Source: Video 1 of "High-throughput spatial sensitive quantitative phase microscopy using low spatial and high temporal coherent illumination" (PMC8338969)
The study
The authors compare light sources for quantitative phase microscopy, including a pseudo-thermal source (laser light passed through a rotating diffuser and a multimode fibre), and try it on test objects, sperm cells and placenta tissue.

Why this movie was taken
It is the live-cell test. Unlabelled human sperm, from a high-motility fraction diluted in culture medium, are in a 170 µm deep PDMS chamber on a reflecting silicon wafer under a coverslip. Single panel, greyscale: raw interferograms, not phase maps. The stripes are interference fringes between object and reference beams; optical thickness in the sample shifts them locally. No fluorescent marker. Objective 60×/1.2 NA water immersion. Acquired at 30 frames per second; the file has repeated frames, so playback timing is uncertain. No clock or scale bar is visible in the frames shown.

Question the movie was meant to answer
What can be seen of live sperm cells, and of any movement, in interferograms recorded at this camera speed?

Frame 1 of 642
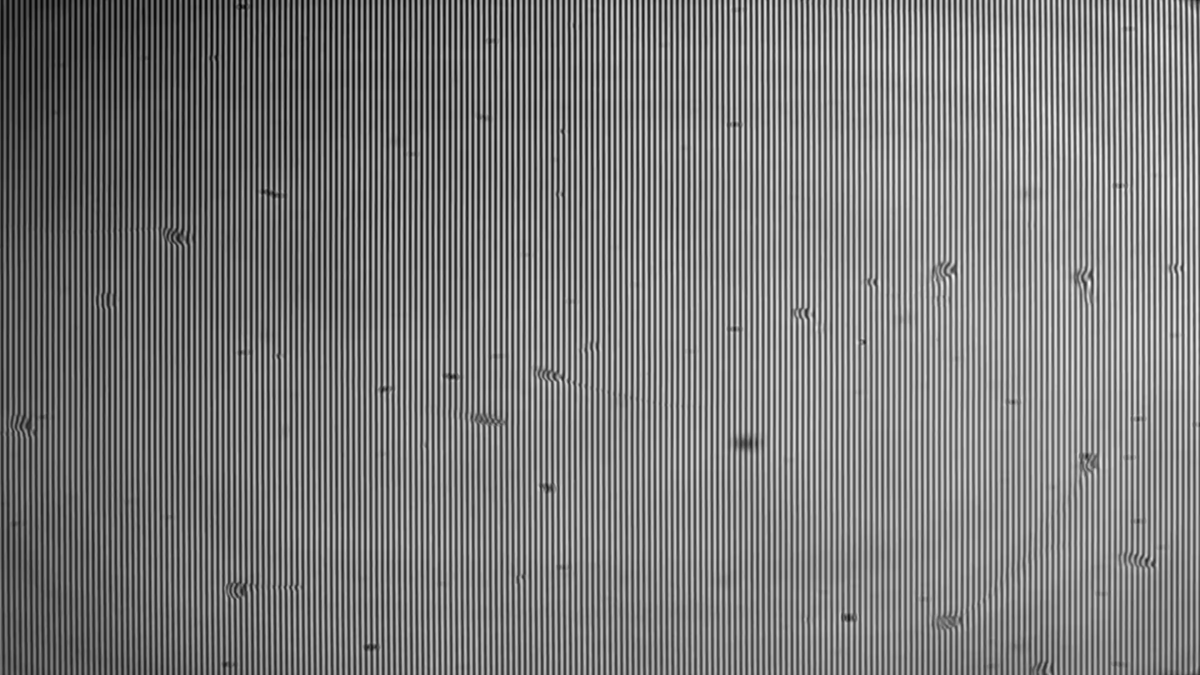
Human sperm are suspended in culture medium, each an elongated cell built to carry a paternal genome. The flattened head holds DNA packed tightly by protamines beneath an acrosomal cap, the midpiece carries mitochondria, and the long flagellum contains the axoneme. From other work, dynein motors slide the axoneme's microtubules in alternation, using ATP to send bends down the tail and push the cell forward, often at 10 to 20 beats per second; tethered human sperm beat at about 20 per second [PMC5680276]. At 30 frames per second, the movie can test whether cells change position and posture, but it would sample each beat only a few times at best.

Eleven head-sized bodies bend the fringes strongly, as expected for sperm heads, whose dense chromatin delays light more than the medium does. A few other compact bodies are smaller and show no tail, so they are probably particles or cell fragments rather than sperm. The tails are thin and shift the fringes far less: faint ripples trail from heads near the centre, at upper left and at lower left. At right two tails overlap: a curved one from the lower head and a straighter one descending from the head above it. The heads are scattered and point in different directions, with no obvious clumping. Other cells may lie out of focus in the deep chamber, and some small dark marks may be debris. The high-motility preparation suggests swimmers, but this single frame cannot show which cells are moving.

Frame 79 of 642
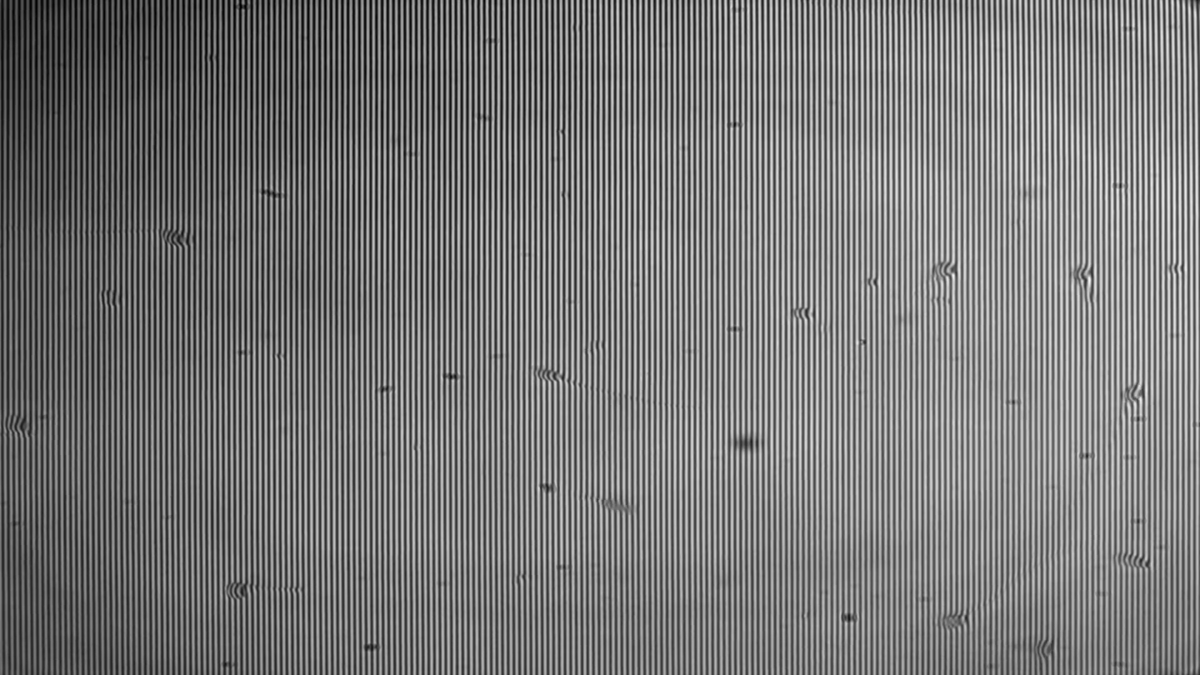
Two sperm are swimming, while most others hold their places, so this is self-propulsion and not a current carrying everything along. One moves from below the central tailed cell diagonally down and to the right, covering between five and six head lengths at a fairly even average pace. It passes a mark that never moves, probably debris. Its head's fringe distortion changes from elongated to compact and then elongated and fainter, mainly because the head swings between pointing rightward and pointing downward; the picture is stretched sideways, so a rightward head looks longer. Changes in its strength and apparent width suggest that the flattened head also rolls, tilts or leaves focus. The second, near the right edge, climbs over about three and a half head lengths. A third cell at the lower right edge creeps upward by nearly one.

Dynein-driven bending of the tails probably supplies the thrust: the first swimmer's tail takes different bends from sample to sample, but single beats cannot be followed here. Several remaining bodies shift slightly; the central cell's head and tail stay put, so it may be immotile or stuck to a surface. The curved trace at right persists with the lower head after the upper swimmer leaves, so it is that cell's tail.

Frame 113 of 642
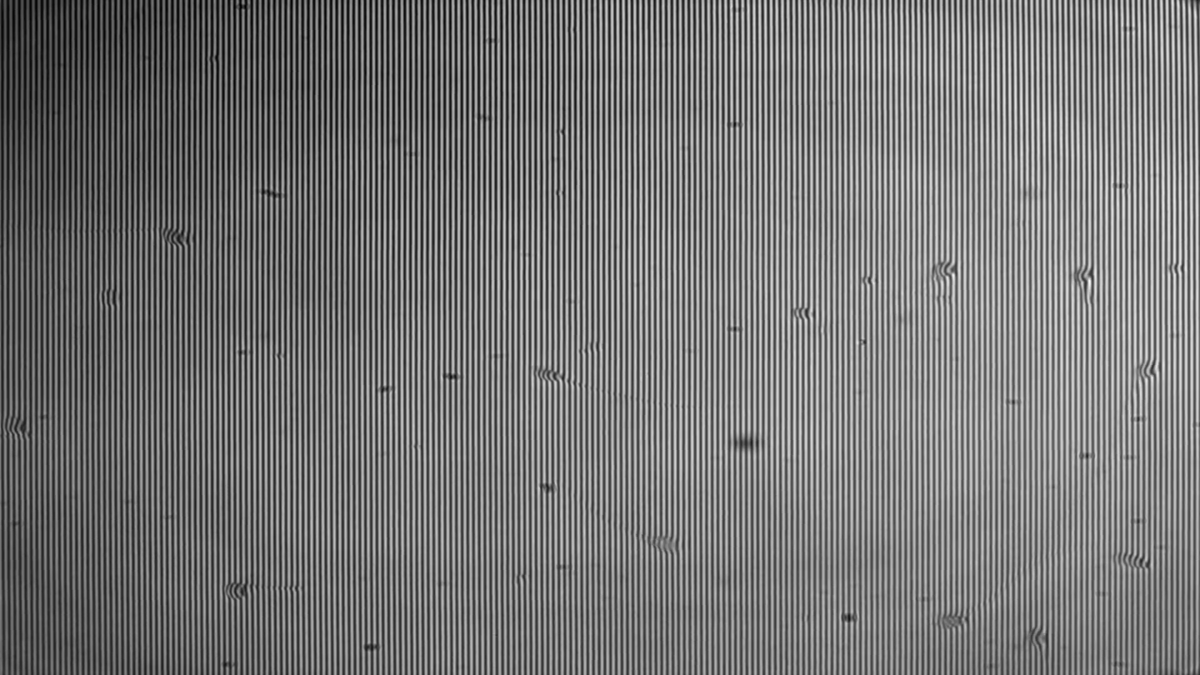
The same two sperm keep swimming while most of their neighbours stay in place, so thrust still comes from individual cells. The one below the central cell advances about two and a half head lengths, down and to the right, but it weaves: its head moves mostly downward, swings briefly back, then pushes right. Its fringe distortion alternates between compact and faint, elongated forms as the head points more downward or more rightward. That alternation is first of all a side-to-side swing, though rolling, tilting or depth changes probably add to the changes in strength. Its tail now shows as a faint curve behind the head.

The right-edge swimmer climbs about one head length and veers right in small sideways steps, its tail trailing below. In other work, bending waves along the flagellum swing the head from side to side; that probably explains both paths, although the beat itself is not resolved. The lower-right cell still creeps upward, now slightly left. The central cell's head and tail remain fixed, strengthening the case that it is immotile or attached.

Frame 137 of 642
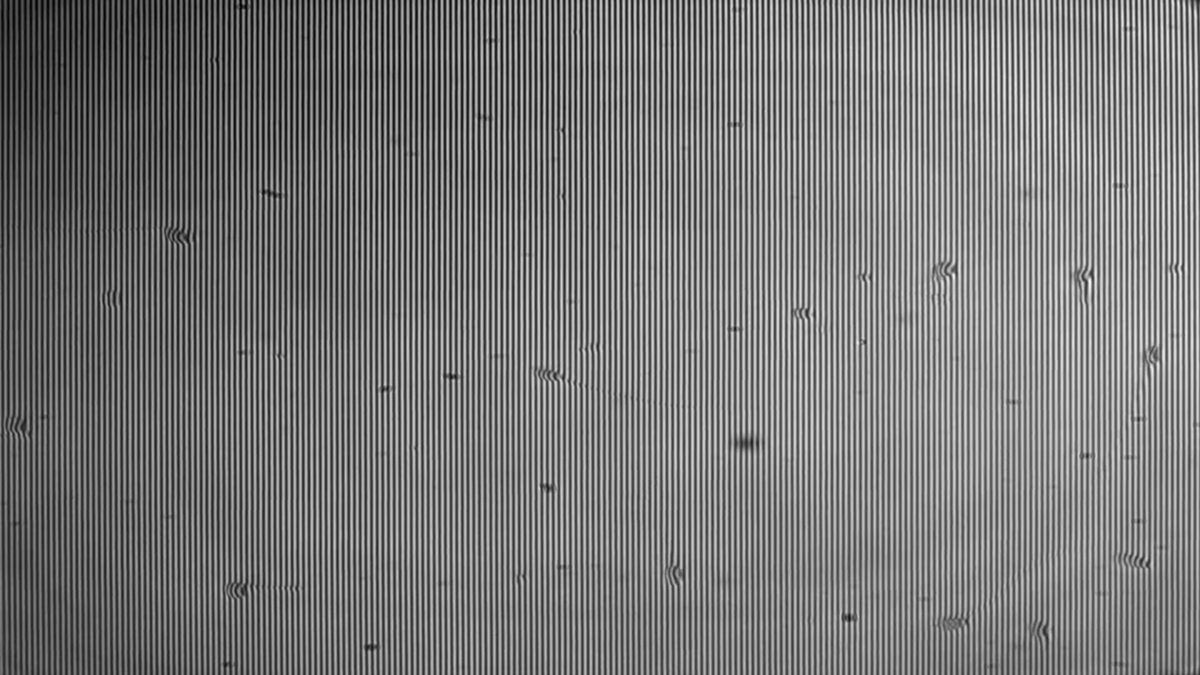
The weaving sperm below the central cell keeps swimming at nearly its earlier pace, gaining about one and a half head lengths as its head turns from diagonal to almost straight downward. Its head first swings right, then swings back left while descending, with a small rightward step at the end. The fringe distortion changes from faint and elongated to compact and stronger, and the tail trace is hard to see, which fits a head turned downward, and perhaps rolled, by the flagellum. Its pace falls by only about a fifth, so this need not mean weaker thrust.

The right-edge swimmer climbs nearly a head length in small sideways steps, tail still trailing, while its head distortion alternates between broad and compact, so this cell's head probably rocks too. The lower-right cell still creeps upward, now slightly right, so its earlier leftward drift was not a fixed heading. The central cell's head and tail remain still. Most other heads hold position, shifting only slightly, so no shared flow is evident.

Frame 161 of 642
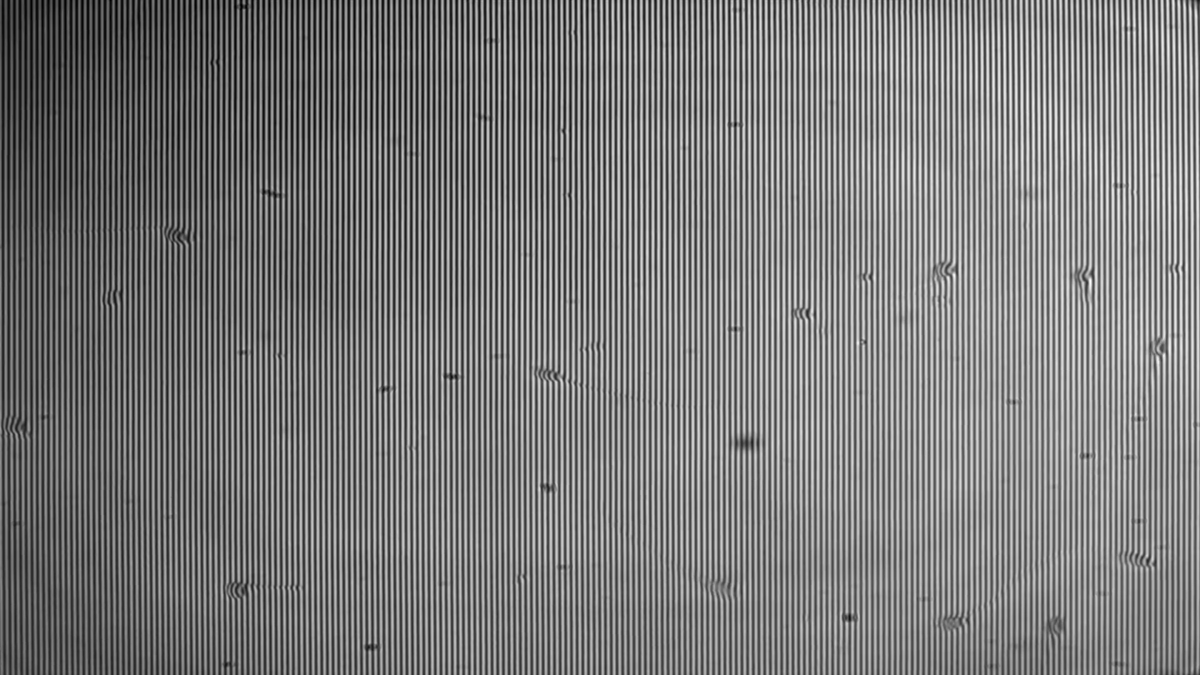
The weaving sperm is still swimming at about the pace of the last interval, so its modest slowing has not become failing thrust. It covers roughly one and a half head lengths, down and to the right, in uneven steps as its head turns from straight downward to diagonal. The compact head distortion becomes longer and fainter as the tail trace reappears, trailing behind toward the upper left. The longer form follows the new head direction; the fainter fringe shift together with a broad head suggests that the flat head has also rolled or that the cell has changed depth.

The right-edge swimmer rocks more than it advances: its head swings sideways by up to about half a head length, broadens and tilts, then becomes compact again, while it climbs less than half. Flagellar bending probably drives this rocking, but its beat frequency cannot be read from these steps. The lower-right cell creeps right and slightly up, mostly early on. The central cell and most other heads stay put, so motility still differs sharply between neighbours.

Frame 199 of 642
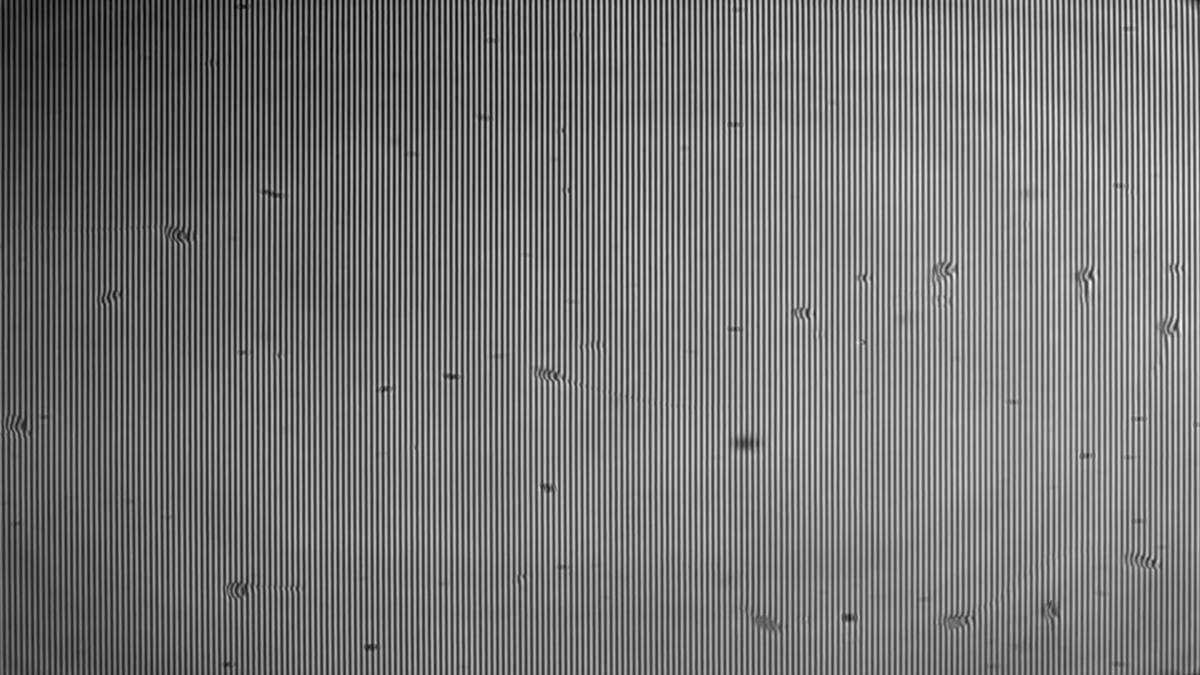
The weaving sperm keeps propelling itself, repeating the alternation seen before: it gains a little over two head lengths down and to the right, but unevenly. Its faint head first edges right, then swings slightly back while descending and becoming compact, pointing almost straight down. It finally pushes right, elongating and fading again as it points rightward, with a short tail trace behind it. The return of this sequence strengthens the case for a head swung from side to side by the tail; rolling, tilting or depth changes probably account for the fading.

The right-edge swimmer advances more than it did last time, climbing about one head length and veering right, with one swing back to the left. Its tail trace also changes angle behind the head, so the flagellum and head reorient together; dynein-driven bending probably does this, but single beats remain unresolved.

The lower-right cell gains more than half a head length upward while rocking sideways, so it is probably a weak swimmer. The central cell and most others still hold position.

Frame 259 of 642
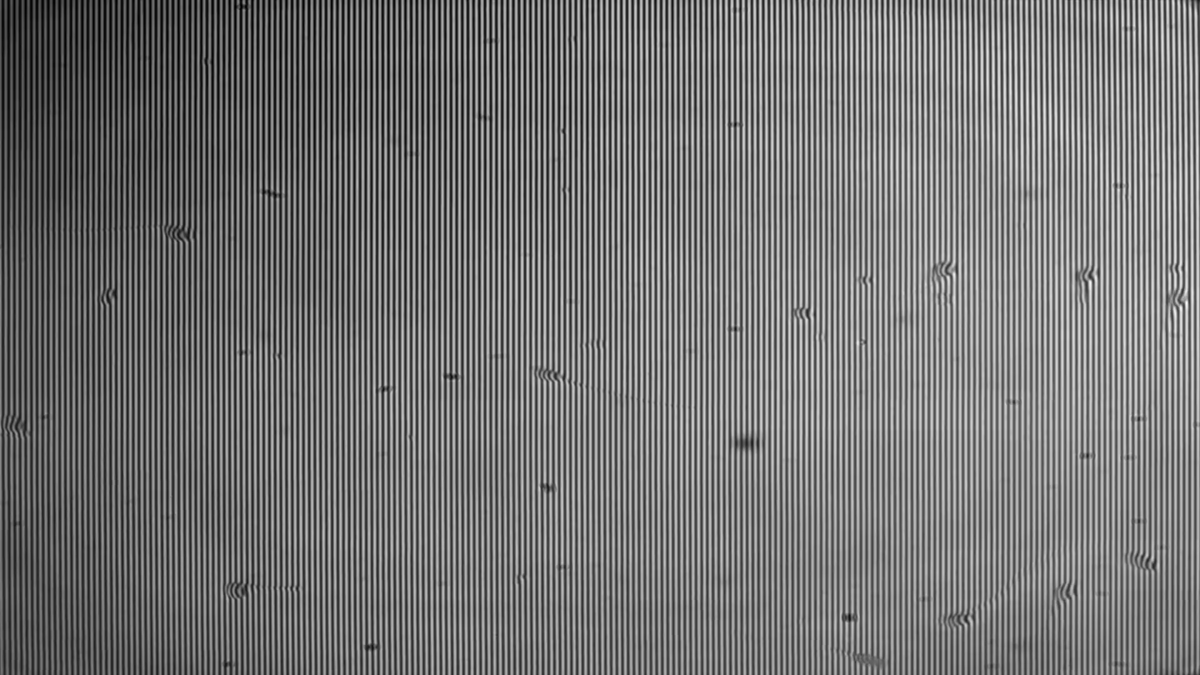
The weaving sperm still drives itself down and to the right, making one of its longer recent runs, between three and three and a half head lengths. It first barely moves, then pushes right with an elongated, faint head, descends with a slight swing back as its head becomes compact, and finally makes a large rightward step as it elongates again with a short tail trace behind. Each rightward push again coincides with the elongated form because the head then points rightward. The changes in fringe strength fit repeated rolling or tilting of a flat head as well, though depth changes remain possible.

The right-edge swimmer climbs nearly one and a half head lengths, rocking as it goes, and nears a small, round, motionless body, too small to be a sperm head and without a tail. Its own tail trace lengthens and shortens, probably as the bending flagellum moves in and out of focus. The lower-right cell gains a little over one head length up and right; this sustained progress makes it slow but truly progressive.

At far left, a body changes from broad to narrow without travelling. It is a short rod about half as wide as a sperm head, with no visible tail, so it is more likely a particle or bacterium tumbling and coming into focus than a tethered sperm. The central cell remains still.

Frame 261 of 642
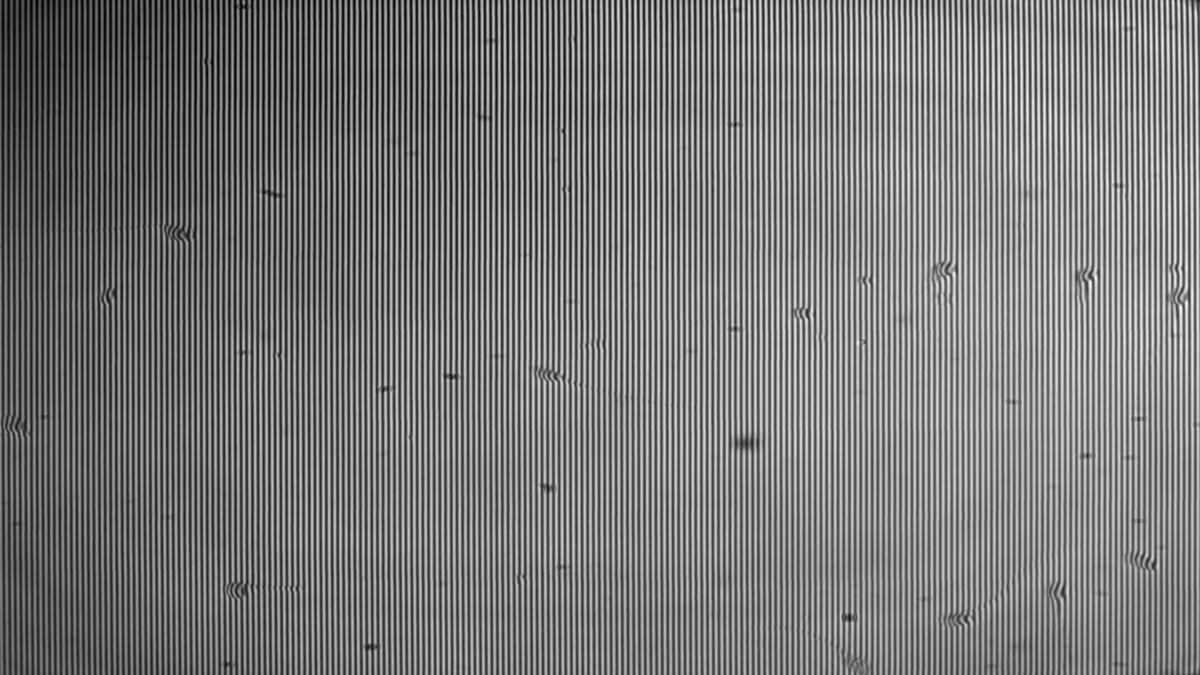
The motile sperm change posture far more than they advance in just two frames, as expected if each head is being swung by its own flagellum. The weaving sperm's head swings back and down by nearly half a head length, shortening from its elongated form as it turns downward, while a longer stretch of strongly curved tail appears behind it. A longer tail behind a shorter-looking head shows that tail visibility does not simply follow head shape: bending and depth along the flagellum probably change it separately.

The lower-right cell's head also swings left and narrows while its tail stays below, so it probably pivots or rolls. The right-edge swimmer barely advances, but its tail swings rightward under the head and shortens.

At the stated camera rate, two frames span about 0.07 s, near one typical human beat, so these are probably fragments of beat cycles, though repeated frames make timing unsafe. The central cell and other stationary heads do not shift, so neither vibration nor flow explains the swings.

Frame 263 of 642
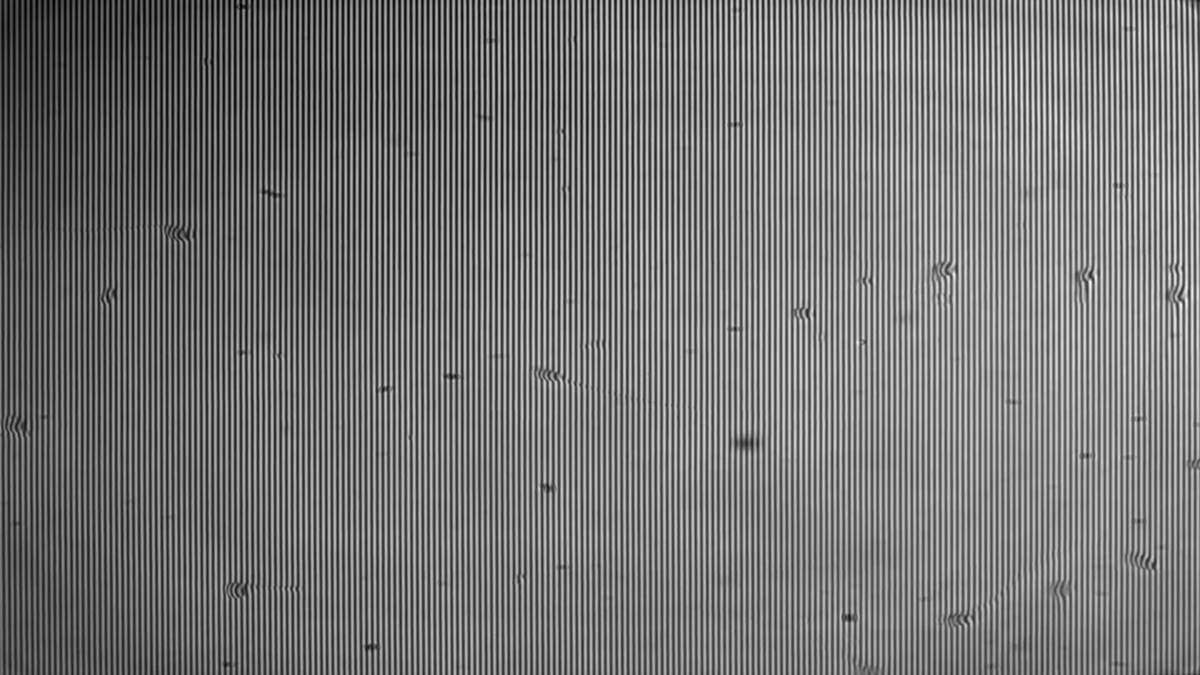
The motile sperm reverse the swings they made two frames ago, as expected if each head is rocked by its own beating flagellum. The weaving sperm's head, which had just swung back, pushes about half a head length right and slightly down, reaching the lower border; the long tail curve shrinks to a short trace behind it. The lower-right cell's narrow head broadens and fades again with a slight shift right and up, so its earlier narrowing was a passing roll or tilt, not a lasting turn. The right-edge swimmer edges left and slightly upward as its head distortion tilts.

These reversals fit dynein-driven bending, but two-frame sampling cannot give a beat frequency.

A new head-like distortion appears at the right border, well below the right-edge swimmer. It is probably another sperm swimming in, though a cell rising into focus could look the same. The central cell and other stationary heads remain still, so this is not a shared current.

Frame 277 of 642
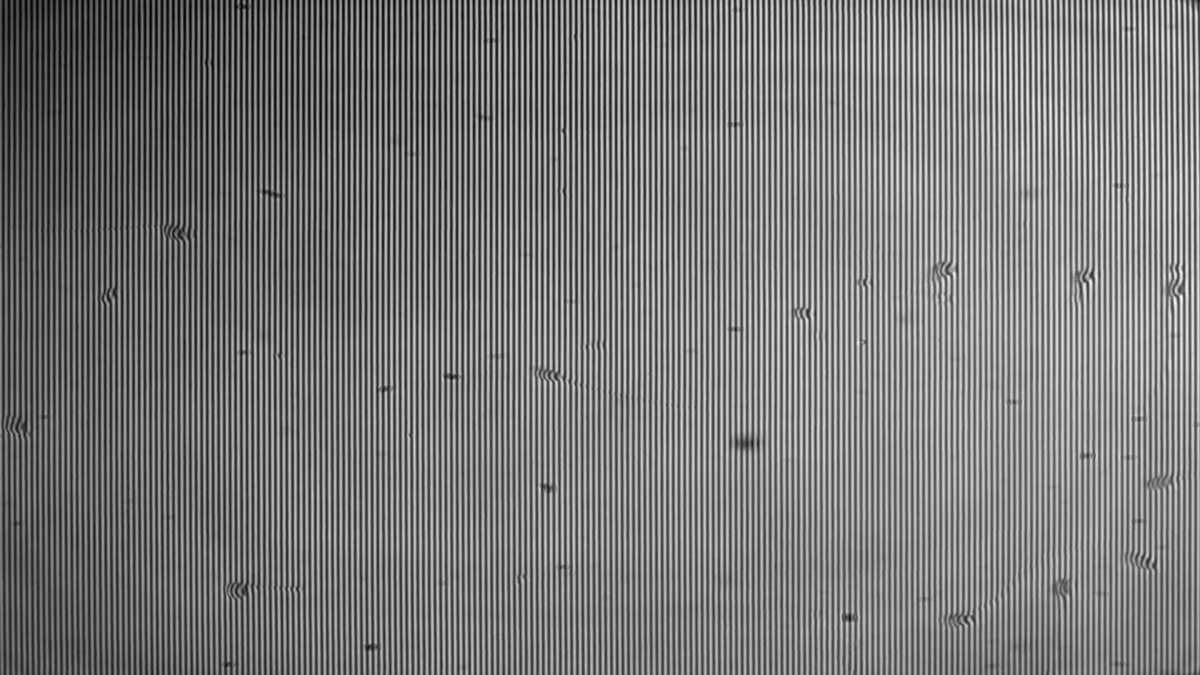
The newcomer is a swimming sperm, not a cell that merely rose into focus: it moves inward from the right border, left and down, by about a head length or a little more, with its tail following. Its head alternates between elongated and narrower, more compact forms as it swings between pointing left and pointing steeply down, with a clear leftward gain in the last step as it elongates again. This resembles the weaving sperm's pattern, so its head is probably swung by the beating flagellum, with some rolling, tilting or depth change.

The weaving sperm's head leaves across the lower border early on; its tail stays in view behind it, taking a new bend from sample to sample, so the cell is still beating as it goes. The right-edge swimmer rocks and climbs about a third of a head length, until its fringe distortion nearly merges with that of the small round body above. That body does not move, so contact or pushing cannot be inferred. The lower-right cell rocks and changes shape with almost no net advance, so its beating currently yields little progress. The central cell and other stationary heads stay put.

